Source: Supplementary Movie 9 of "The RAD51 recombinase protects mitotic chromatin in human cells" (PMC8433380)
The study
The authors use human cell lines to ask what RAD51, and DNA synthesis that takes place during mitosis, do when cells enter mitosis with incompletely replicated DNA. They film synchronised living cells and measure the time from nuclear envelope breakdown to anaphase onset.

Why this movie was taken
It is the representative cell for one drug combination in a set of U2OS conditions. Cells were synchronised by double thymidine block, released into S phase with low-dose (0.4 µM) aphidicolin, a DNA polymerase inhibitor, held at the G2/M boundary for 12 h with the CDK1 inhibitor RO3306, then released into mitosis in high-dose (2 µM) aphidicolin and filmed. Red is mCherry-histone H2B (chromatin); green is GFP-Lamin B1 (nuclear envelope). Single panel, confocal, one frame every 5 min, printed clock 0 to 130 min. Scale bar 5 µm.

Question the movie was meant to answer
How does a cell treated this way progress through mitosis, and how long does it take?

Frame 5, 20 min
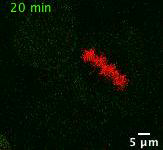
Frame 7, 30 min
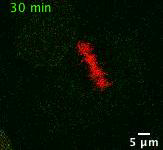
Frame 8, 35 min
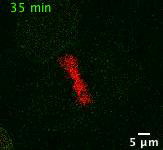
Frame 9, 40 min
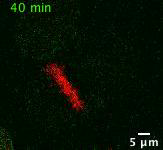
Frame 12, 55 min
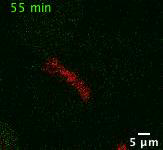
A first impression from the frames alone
The metaphase plate swings back and forth along the spindle axis with a rough rhythm during the hold. Seen: taken together, the plate movements noted one by one form an alternating path. The plate sits at one side at 20-25 min, at the other side at 40-50 min, back at the first side by about 65-75 min, over again at 90-95 min, and back by 105-115 min. It pauses at each turning point and makes quick transits between them. By eye each swing covers roughly 14-23 µm, the half-period is about 20-25 min, and the last swing is the smallest. Neighbouring nuclei move much less and the condensed cell at the field edge does not follow, which argues against stage drift. Known: metaphase spindles can oscillate along their axis when cortical dynein pulls unequally, and poles near the cortex can weaken that pulling. Inference: a prolonged metaphase may reveal a slow relay between the two cortices, or rocking of a loosely attached rounded cell. The swings are large for a spindle inside one cell, so whole-cell motion may contribute. With only about two cycles, a true rhythm is not established.

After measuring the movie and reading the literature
Stalled chromosome plate shuttles back and forth
In one drug-treated human cell waiting to divide, the whole row of chromosomes travelled back and forth in four swings of about 14 to 23 µm, mostly (but perhaps not only) by moving inside a long cell body.

First, the limits. This is one cell, about two cycles, with no label for spindle, membrane or motor proteins. The tests that would settle the cause cannot be run on this movie, and 0 of 5 other U2OS movies repeat the behaviour.

What is seen is solid. While this cell, given aphidicolin in S phase and again in mitosis, waits for anaphase, its chromosome plate travels along a line 7 degrees from its own normal, that is, along the presumed spindle axis. Four swings measure 16.9, 23.0, 18.4 and 13.7 µm, lasting 20, 30, 15 and 20 min, with near-stops at the turns. The track does not depend on threshold. Neighbouring cells do not alternate with it, although the nearest nucleus is too faint to follow at 45-95 min. Post hoc random-walk nulls match in 0.1-0.5% of runs, which supports reversals beyond chance but not a clock.

Does the spindle move in the cell, or the cell with the spindle? Faint cytoplasmic haze outlines a long body of about 45-55 µm. The half that the plate has left still holds cytoplasm. After detrending, the lower edge follows the plate with slope 0.32±0.13, and the plate-to-edge gap varies from about 16 to 34 µm. Against this, undetrended slopes from the red haze were 0.53-0.55 and significant, while green gave 0.14-0.36. A third to a half of the motion may thus be shared with the cell. I put mainly internal motion at 0.65.

The other movies show different things: Movie 7 a single 12-13 µm transit, Movie 12 a drift and partial return, Movie 8 recentring during rounding, Movie 5 motion within about 5 µm; Movie 4 is too short. S-phase aphidicolin or mitotic aphidicolin alone did not produce it in these single cells.

In the text and figures examined (Fig. 5, Supplementary Fig. 6), the paper reports timing, aberrations and death, not plate motion. Spindle oscillation is known: in TYRO3-depleted HeLa cells with excess cortical NuMA and dynein, the nearest case opened, and in Xenopus epithelium. Cortical NuMA can pull human spindles and dynein falls away near the spindle, so alternating pulls are plausible, but shape change is a serious rival and neither was tested. A link through altered microtubule growth under aphidicolin has no support from the controls.

Verdict: a real observation and a large, slow example of a known kind of behaviour in one cell; mechanism and link to the drugs are open.

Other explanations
1. The whole cell rocks or crawls with a centred spindle (0.2 as the main cause). For: red outline slopes 0.53-0.55, sideways drift of about 14 µm. Against: detrended slope 0.32, haze persists in the vacated half. 
2. Cell-shape change or cytoplasmic flow pushes the spindle (0.25 as driver). For: the outline turns two-lobed late; in Movies 8 and 12 plate position changes as the cell rounds. Against: nothing decisive; needs a membrane marker. 
3. Stage drift (<0.03): neighbours do not alternate, though the nearest is too faint to track at 45-95 min. 
4. Tracking error or splicing (<0.02): smooth, threshold-independent. 
5. Focus change (0.05 as contributor): dimming at 45-95 min, but cannot shift a plate 20 µm sideways. 
6. Confined irregular wandering without a rhythm (0.3): only two cycles, half-periods 15-30 min; post hoc nulls disfavour it. 
7. Replication stress alters microtubule growth and so centring (0.1): aphidicolin raises mitotic microtubule growth in HCT116 (PMC12373720). Against: Movies 5 and 7 (S-phase aphidicolin) and Movie 8 (mitotic aphidicolin) do not oscillate.

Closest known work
Nearest opened: PMC6599018 (matching passages). TYRO3-depleted HeLa cells show extensive metaphase spindle oscillations with excess cortical NuMA/dynein; controls move minimally. Same: large spindle oscillations in human metaphase. Differs: scored by angle change and focal-plane loss at 1 min intervals, gene knockdown, not a slow translation in a delayed cell. 
PMC5839792 (opened): Xenopus epithelial spindles oscillate to and from the cortex before anaphase; suppressing this lengthens metaphase. Differs: rapid, frog epithelium. 
PMC6037482 (opened): induced cortical NuMA displaces human spindles; they drift back. Differs: imposed, not spontaneous. It cites Kiyomitsu and Cheeseman 2012, probably a closer precedent, which was not found in the search and not read. 
PMC6240335 (opened): Plk1 limits cortical NuMA; no translation cycle in passages read. 
PMC12373720 (opened): aphidicolin speeds mitotic microtubules; no oscillation in passages read. 
PMC4956306 (opened): no match. 
Left as new: only the size (14-23 µm) and slowness (half-period 15-30 min) in one U2OS cell.

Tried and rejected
Tracking error, splicing and stage drift were disfavoured. Whole-cell motion as the main cause is disfavoured, not excluded. The first multi-edge regression went partly against internal motion (red slopes 0.53-0.55); it saturated at ±30 µm and mixed in slow drift, so I weight the detrended lower-edge fit more but report both. That fit has an outlier at 20 min and is correlated only at r 0.49. An automatic edge finder on the controls failed in many frames of Movies 5, 7 and 12 (false 4.5 µm edges) and worked in Movie 8 and late Movie 7. A box beyond the lower cell end had too few pixels and gave no test.

